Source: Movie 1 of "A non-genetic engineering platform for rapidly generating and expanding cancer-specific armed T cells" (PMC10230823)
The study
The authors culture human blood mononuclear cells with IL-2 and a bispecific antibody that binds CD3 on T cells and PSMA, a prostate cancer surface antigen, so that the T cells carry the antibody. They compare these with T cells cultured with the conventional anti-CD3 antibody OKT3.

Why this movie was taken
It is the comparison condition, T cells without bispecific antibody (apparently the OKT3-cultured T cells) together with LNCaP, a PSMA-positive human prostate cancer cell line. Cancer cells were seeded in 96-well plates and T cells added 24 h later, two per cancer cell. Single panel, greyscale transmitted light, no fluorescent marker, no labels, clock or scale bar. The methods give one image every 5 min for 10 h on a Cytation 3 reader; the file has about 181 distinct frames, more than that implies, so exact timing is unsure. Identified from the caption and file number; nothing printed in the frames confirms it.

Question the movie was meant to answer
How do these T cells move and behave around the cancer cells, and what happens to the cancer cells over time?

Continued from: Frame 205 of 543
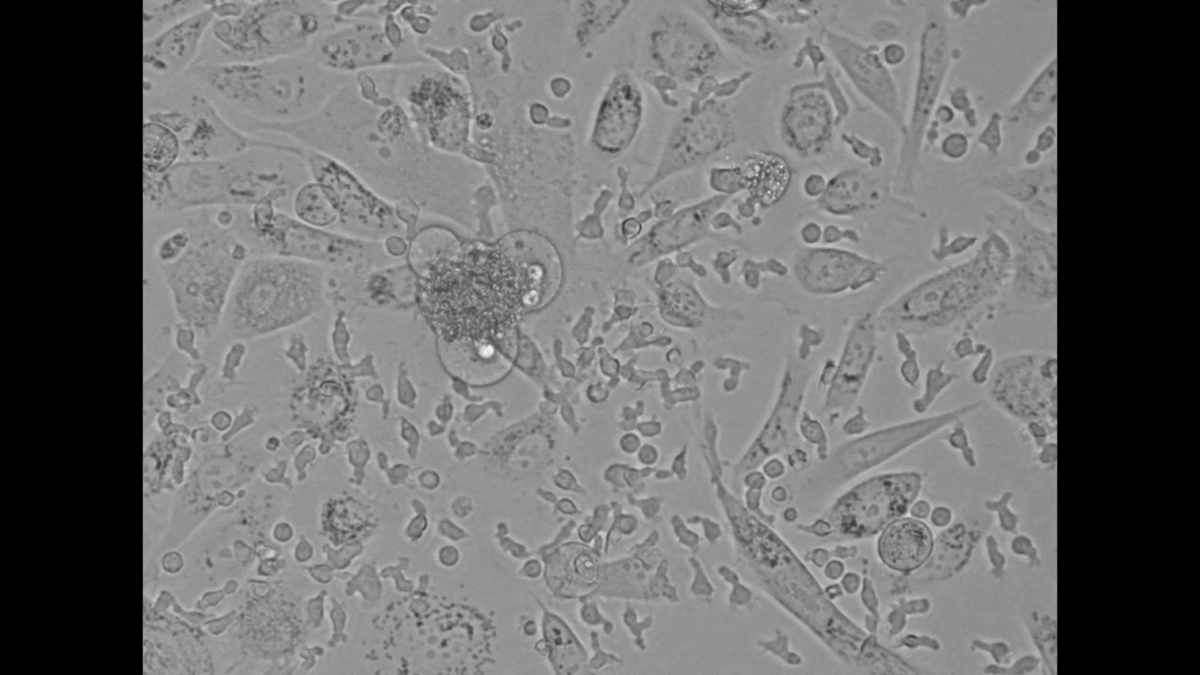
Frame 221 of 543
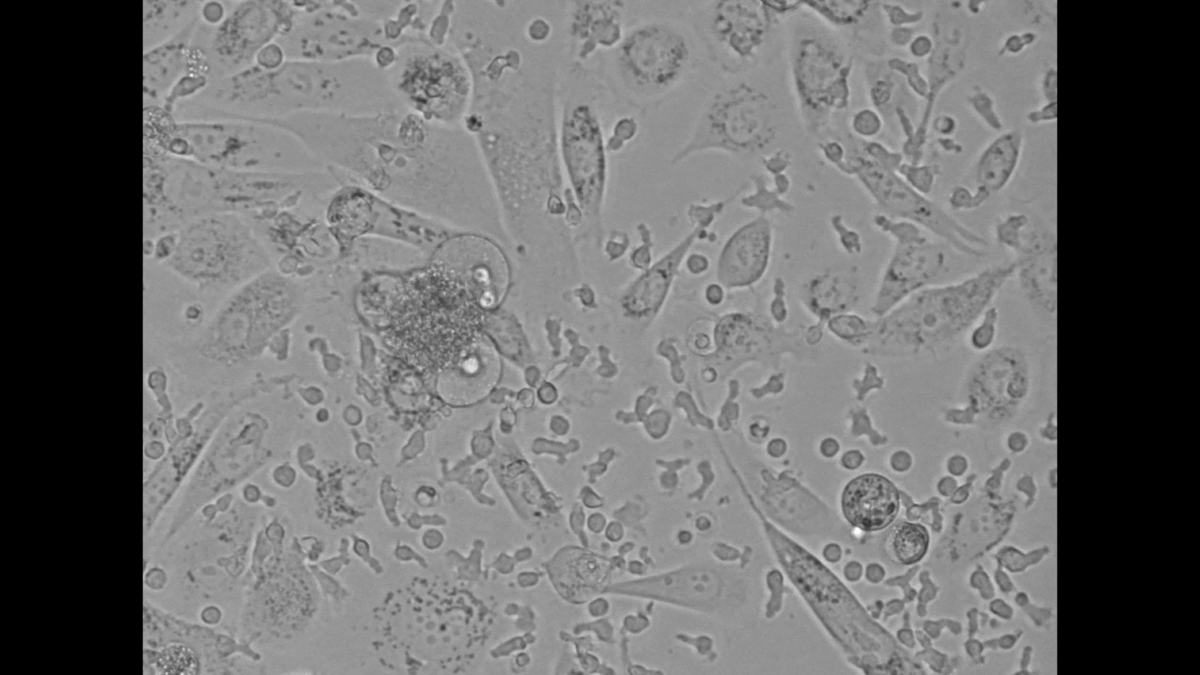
A second site of possible tumour-cell injury is emerging at lower right. The dense oval granular cell does not respread; it rounds into a smooth, refractile sphere with coarse dark clumps, as a cell could do before mitosis, on detaching or in early injury. Its neighbour, the sphere that stayed round without showing a furrow, becomes irregular, throws out a bright bleb and then shrinks into a smaller, dense granular body. Blebbing with volume loss makes apoptosis possible for this neighbour, but a brief cortical contraction could look the same, and only lasting collapse or respreading would separate them. Small round cells, probably T cells, lie nearby, but none forms a lasting ring, so a T-cell trigger is unproven.

The giant cell slides further, then nearly settles, its blebs still closed. A living LNCaP cell with a ring of granules crawls up against its lower left side, so crowding there is tumour-cell migration rather than T-cell attack. The refractile mass appears to drift past it toward lower left.

Elsewhere, LNCaP spindles retract and re-extend while T cells keep crawling.

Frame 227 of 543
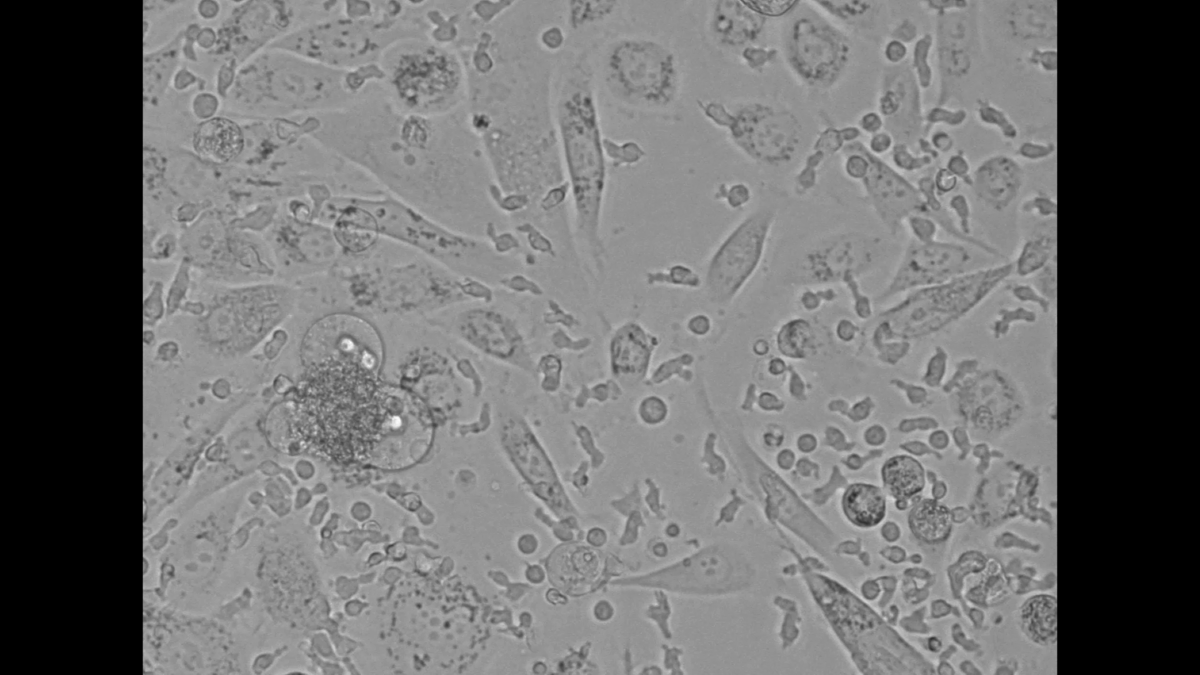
The rounded granular cell at lower right appears to divide, which would make its rounding mitotic. The large sphere first develops a groove across its middle, then two smaller, similar-sized dark spheres lie side by side where it was. An actomyosin ring pinching the cell in two would produce this sequence. That makes injury or simple detachment less likely, although fragmentation remains possible unless the pair respreads. The older shrunken sphere beside them swells back to about the size of the new pair and turns paler and more granular. Regained volume argues against a finished apoptotic collapse, but swelling of a leaking cell could also cause it. Small round cells, probably T cells, touch the group, so T-cell proximity evidently did not prevent the apparent division.

The giant dying cell had not settled: it slides farther toward lower left with its blebs closed, passing the granule-ringed LNCaP cell, which stays in place. The uncovered narrow cell is now a spread oval with a visible nucleus. Failed adhesion and passive drift explain this best. The central spindle retracts into a compact body, while polarised T cells keep crawling.

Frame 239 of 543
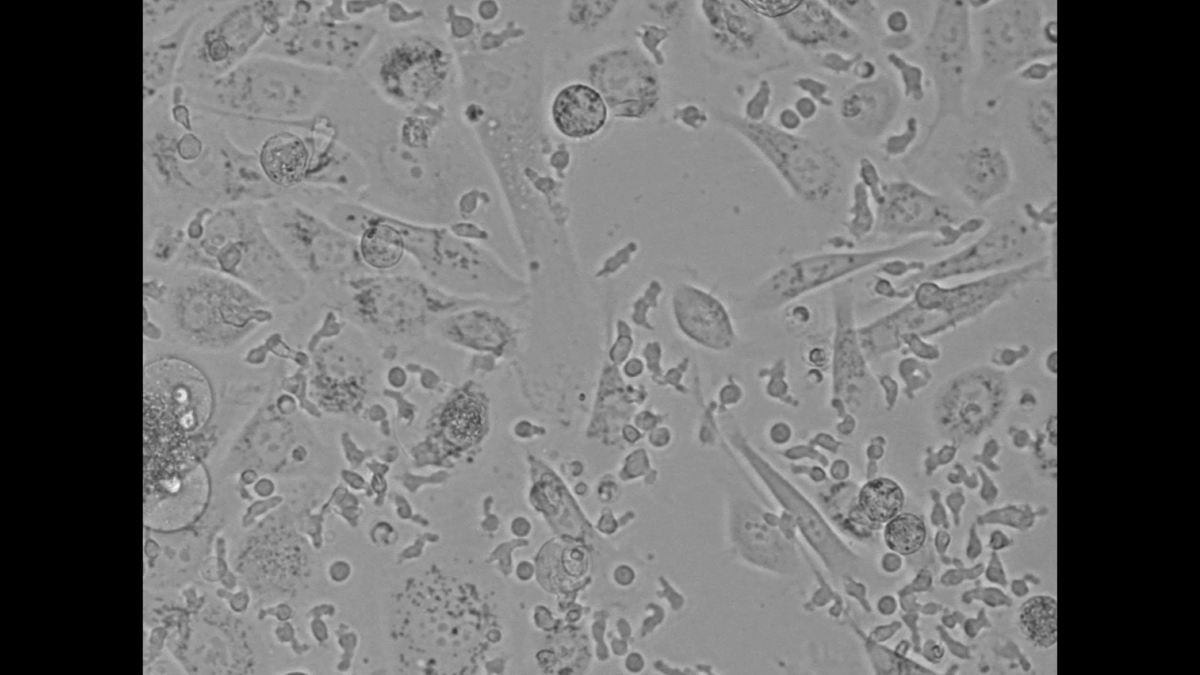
The pair at lower right looks more like daughters of a division, because one now flattens into an irregular granular cell, as a daughter does when it rebuilds adhesions. Its partner stays round, and so does the older sphere, so division is likely but unproven.

Near the top, the granular spindle withdraws its processes and passes through a lemon shape to a smooth sphere. Cortical tension probably drives this, before mitosis or in detachment or early injury; no T-cell ring precedes it.

The giant dying cell drifts partly out of view with its blebs still closed. The granule-ringed LNCaP cell it passed contracts into a dense, ragged body; similar neighbours respread, so this need not be death. A detached, probably dead cell with a swollen membrane floats through the centre.

A thin, vesicle-rich LNCaP cell extends a broad sheet into open substrate. Several T cells, some rounded, now gather over the small triangular cell below it, perhaps in synapses, but it has not collapsed.

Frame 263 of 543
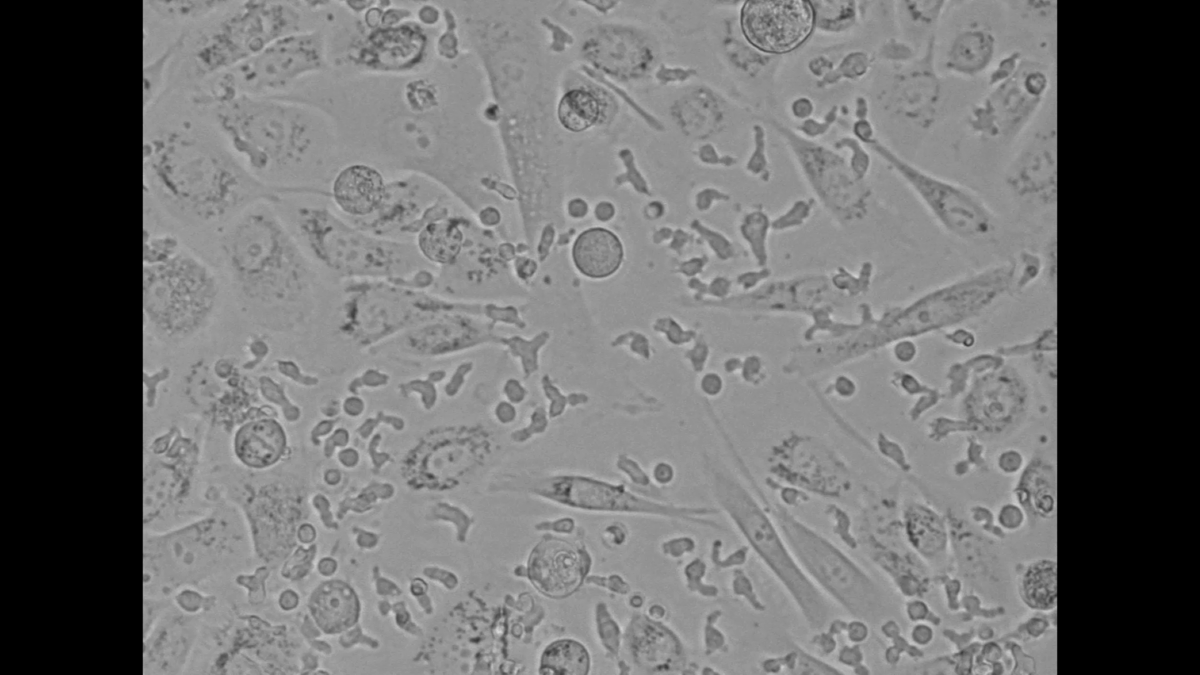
LNCaP proliferation is now clearer than killing. The smooth sphere near the top cleaves into two equal, overlapping daughters, and one flattens while the other stays round, so its rounding was mitotic. At lower right both paired spheres give way to flat granular cells, confirming division; the older sphere beside them, which had blebbed and shrunk, is also replaced by a flattening granular cell and so apparently recovered.

Two more cells round up: a flat cell at left contracts through a triangle into a smooth sphere that later shows a pale band, perhaps a chromosome plate, and the central oval stretches into a spindle before rounding rapidly. Cortical tension and adhesion release would drive both, but neither has divided yet.

The closest thing to a T-cell attack so far occurs at lower right. Several T cells press onto a small oval granular cell for several images, and it contracts into a dense, ragged body with bright edges beneath them. As they leave, it becomes a smooth oval again. A sublethal hit, ordinary retraction or overlap with the T cells could explain this, but it was not visibly killed.

The granule-ringed cell's dense contraction was also reversible: it respreads around a clear nucleus. The triangular cell under T cells apparently lengthens into an intact spindle. The giant dying cell drifts out of view without visibly bursting.

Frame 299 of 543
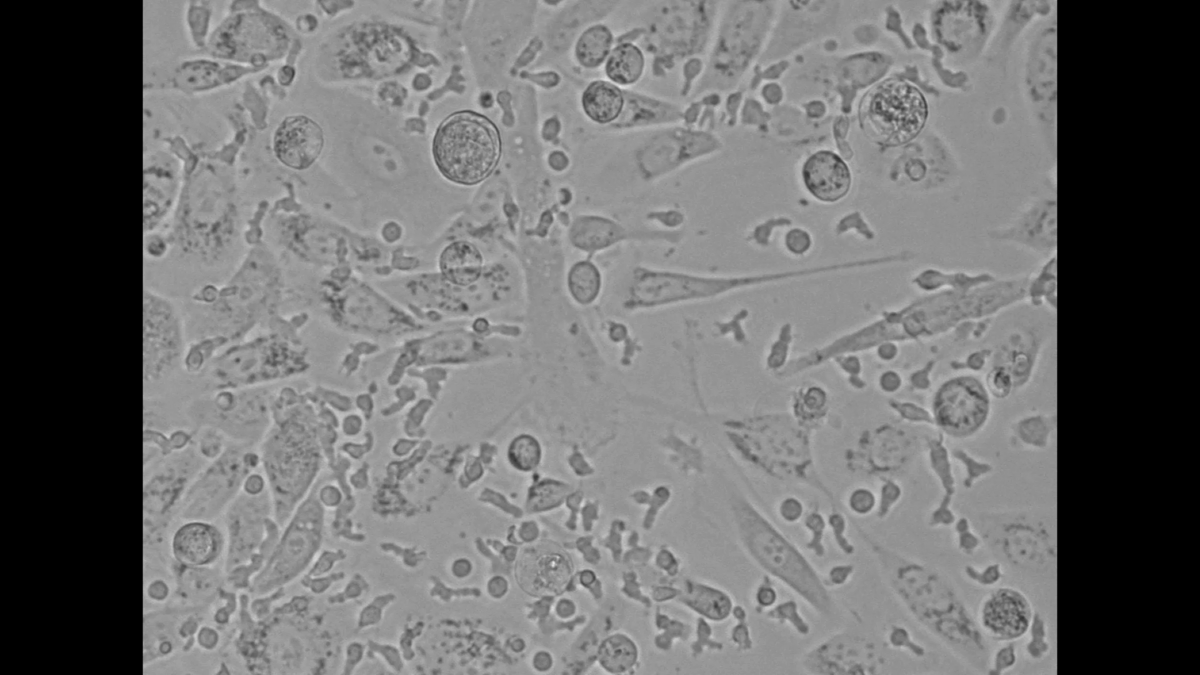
The LNCaP cells are completing mitosis despite the T cells around them. The central sphere holds its shape, probably while chromosomes align, then cleaves quickly into two equal spheres; one daughter later extends a process and the other becomes oval. The dark spindle below rounds and follows the same course, its daughters starting to spread among many T cells. The banded sphere at left also divides, supporting the chromosome-plate reading, and another rounded cell near the top ends as a pair. Cytokinesis followed by respreading makes apoptotic fragmentation unlikely.

More cells may be entering mitosis: the tailed spindle at upper right retracts into a sphere, and the granule-ringed cell at right rounds late, though neither has divided.

Two large refractile bodies drift across attached neighbours, probably detached dying cells. A small body at right trails a ballooned clear membrane that is later lost, perhaps by rupture, but its death began unseen. T cells remain polarised and mobile, with no clear new killing.

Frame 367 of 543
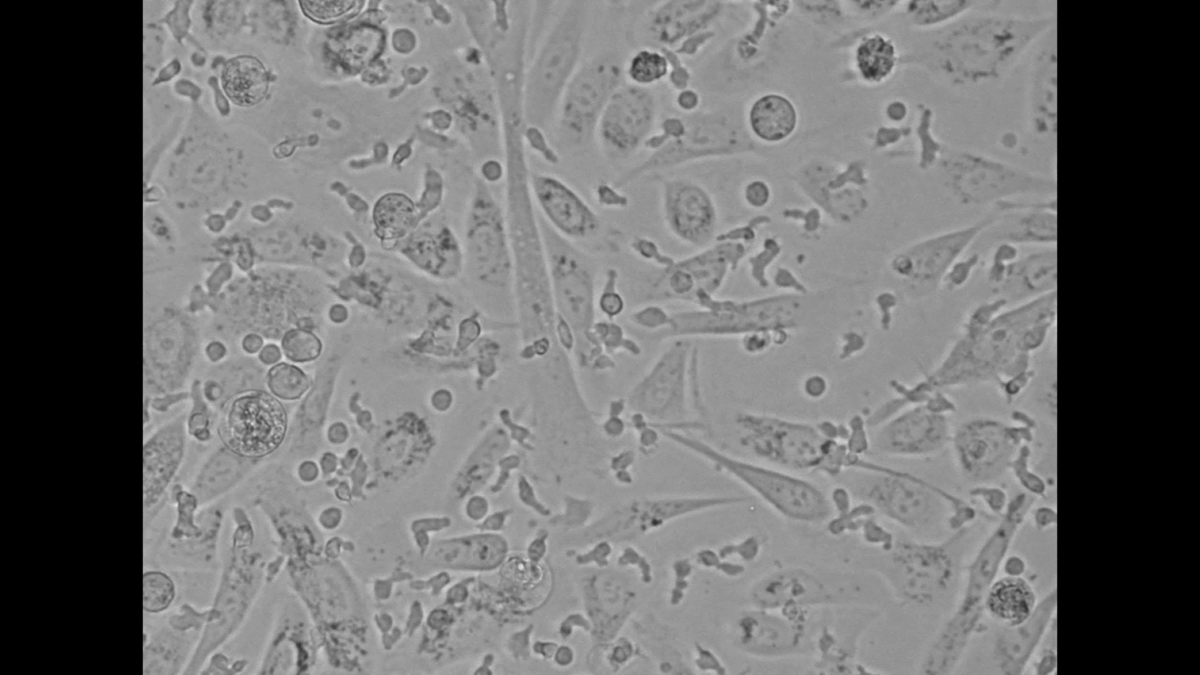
The LNCaP population keeps dividing faster than it visibly loses cells, so these T cells are not containing it here. At left, a spindle cell shortens to an oval with a clear nucleus, rounds into a smooth sphere and then splits into two equal daughters while T cells touch its edge. The two spheres left open earlier also divide: the one at upper right pairs quickly, and the granule-ringed one at right cleaves somewhat later. The daughters flatten, so their adhesions and cytoskeletons are working again.

The coarse refractile body drifts from upper right to lower left, past attached cells, and stops near the new daughters. Its speed and unchanging round shape fit passive transport of a detached, probably dead cell. The large thin cell narrows into a long column without blebbing, so it is remodelling.

Late on, two dense, dark, ragged bodies appear near the top. These could be new deaths or drifted-in debris; small cells touch one, but no sustained T-cell attack is seen beforehand. T cells otherwise stay polarised and mobile.

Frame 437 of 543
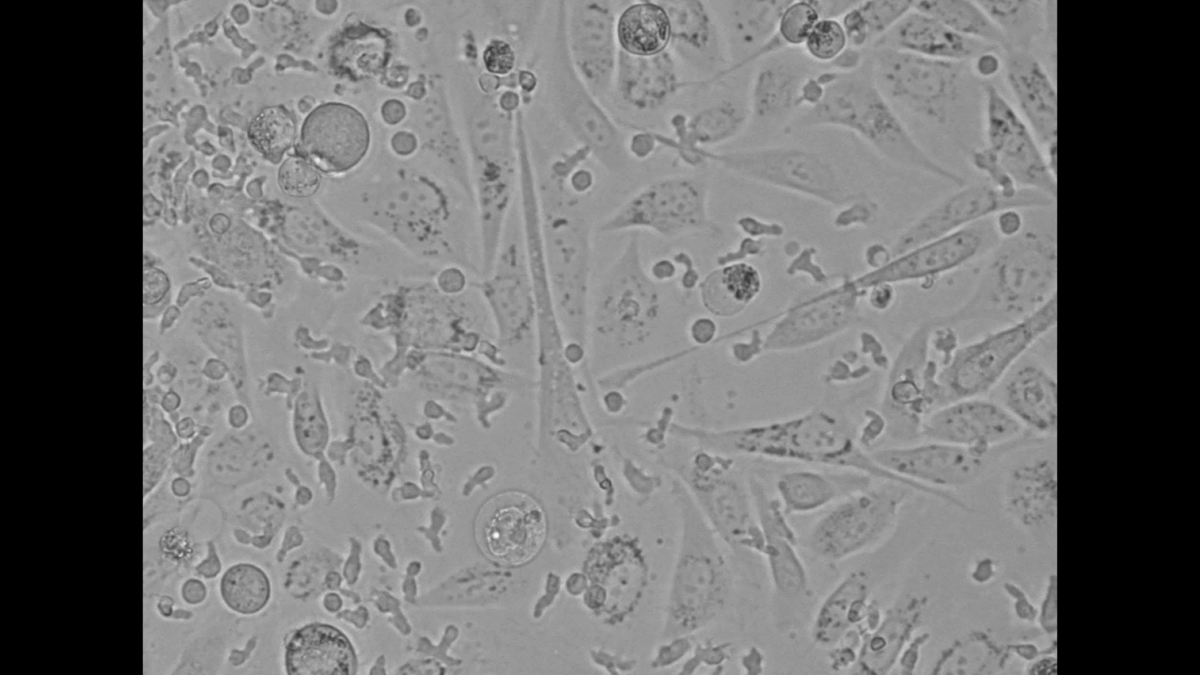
The LNCaP cells keep proliferating, and the newest divisions finish with T cells nearby. The smooth sphere near the top splits into two, and one below the right-hand spindles rounds up, holds its shape for about nine images and then cleaves quickly into equal daughters, which have probably already flattened among their neighbours. Two more round cells at upper right end as pairs. At lower left one smooth and one large granule-ringed cell round late, perhaps entering mitosis. At upper left a broad, flat cell with visible nucleoli contracts within one image into a large smooth sphere, so it too is probably entering mitosis. In the left-hand pair born earlier, one daughter spreads but the other stays round much longer, so re-adhesion is not equally fast.

Detached dead or dying cells travel through. One dark, ragged body drifts to the tip of the narrowing column cell and stays compact. The other crosses leftward to the column's foot, carrying a clear blister on the way. A further blistered body enters from the right and settles near a long spindle, suggesting water entry into a failing membrane. The pale disc that holds the vacuole also comes loose and slides past its granular neighbour, so its adhesion has failed. T cells remain polarised and mobile, without lasting rings before these changes.

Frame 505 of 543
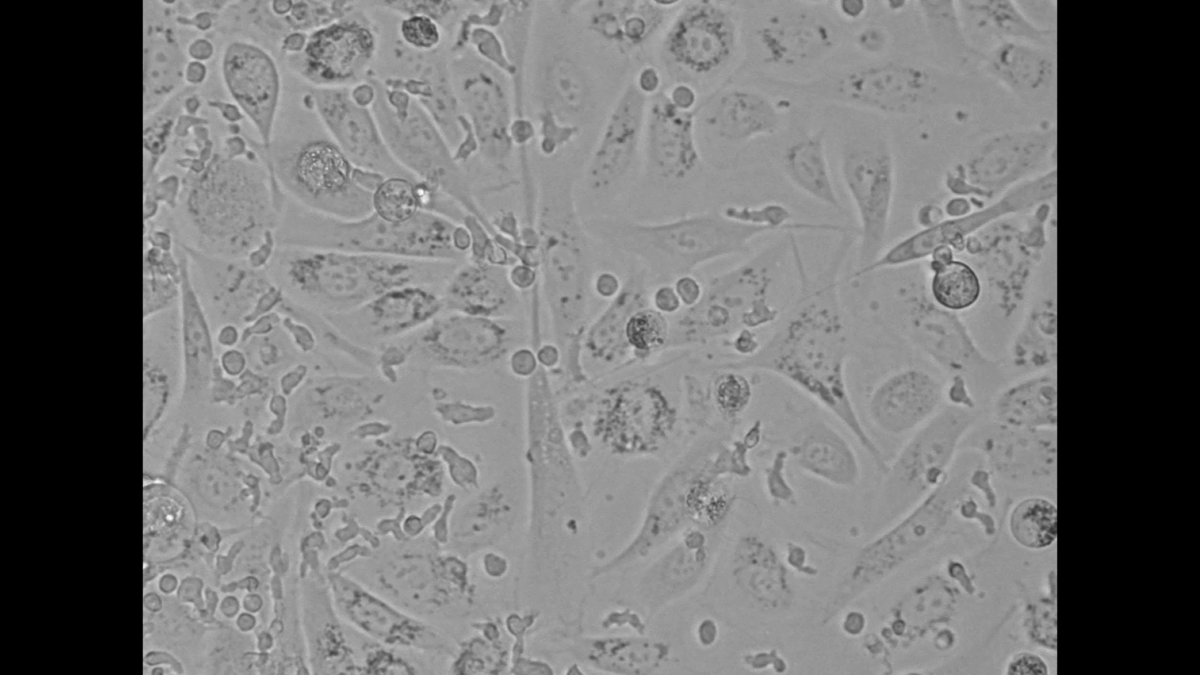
The LNCaP cells keep cycling through division, and the clearest new ones finish with T cells around them. The smooth sphere at lower left cleaves into two equal cells, then the large sphere at upper left becomes a matched pair, with blebs at its edges, and both daughters flatten, which confirms that its rounding was mitotic. The big granule-ringed sphere at the lower margin splits next. Later the granule-ringed cell at left rounds, splits and is already replaced by flattening granular cells, so its daughters rebuilt adhesions quickly. At right, a compact dark sphere slides in from the margin beside a blebbed body and stops against a spindle; it entered already round, so mitosis and detachment are both possible.

Dead cells continue to deteriorate. The blistered body loses most of its clear sac while its dense core persists, probably through membrane rupture or deflation. Another drifting body briefly carries a thin, ballooned membrane; its death was not recorded. The loose disc with the enclosed body keeps sliding across attached neighbours toward the left margin.

T cells crawl over the large granular cell near the column and it remains spread, while the angular cell nearby only reshapes. Some T cells rest rounded along the column cell, without visible damage, so pausing there is not evidence of a lethal synapse.

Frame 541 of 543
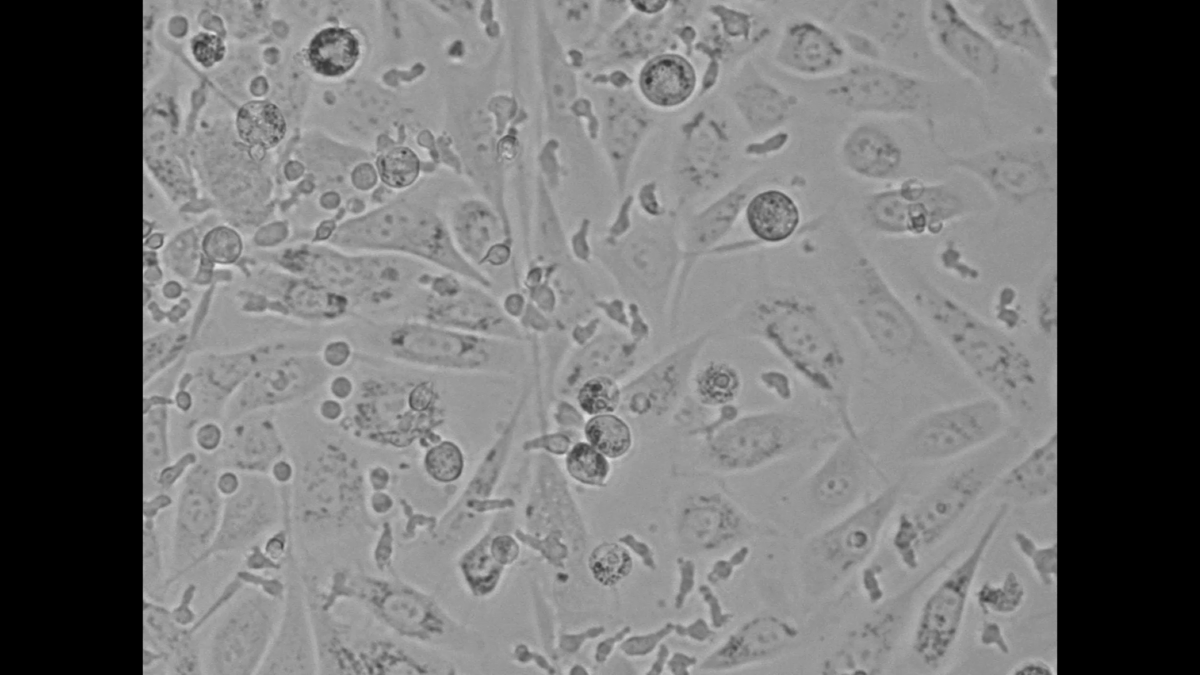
The LNCaP cells are still dividing as the movie ends. The large granular cell near the column first gathers its granules into a tight ring, then releases most of its adhesions and rounds up. It holds that sphere while chromosomes probably align, then cleaves late into two similar daughters. It does this touching a dead, dark body, with T cells passing. The tailed cell at upper left also rounds and probably splits, and two granule-ringed cells near the top become smooth spheres, probably entering mitosis.

The sphere beside the right-hand spindle does not divide but slides well to the left across attached cells. It could be loosely held in prolonged mitosis, or detached and dying.

T cells remain polarised and mobile, and spread tumour cells survive their contacts. Overall, these T cells search actively without visibly controlling the tumour cells. Some cells died, but no death followed a sustained T-cell attack. This movie alone cannot show whether the missing PSMA bridge is why.

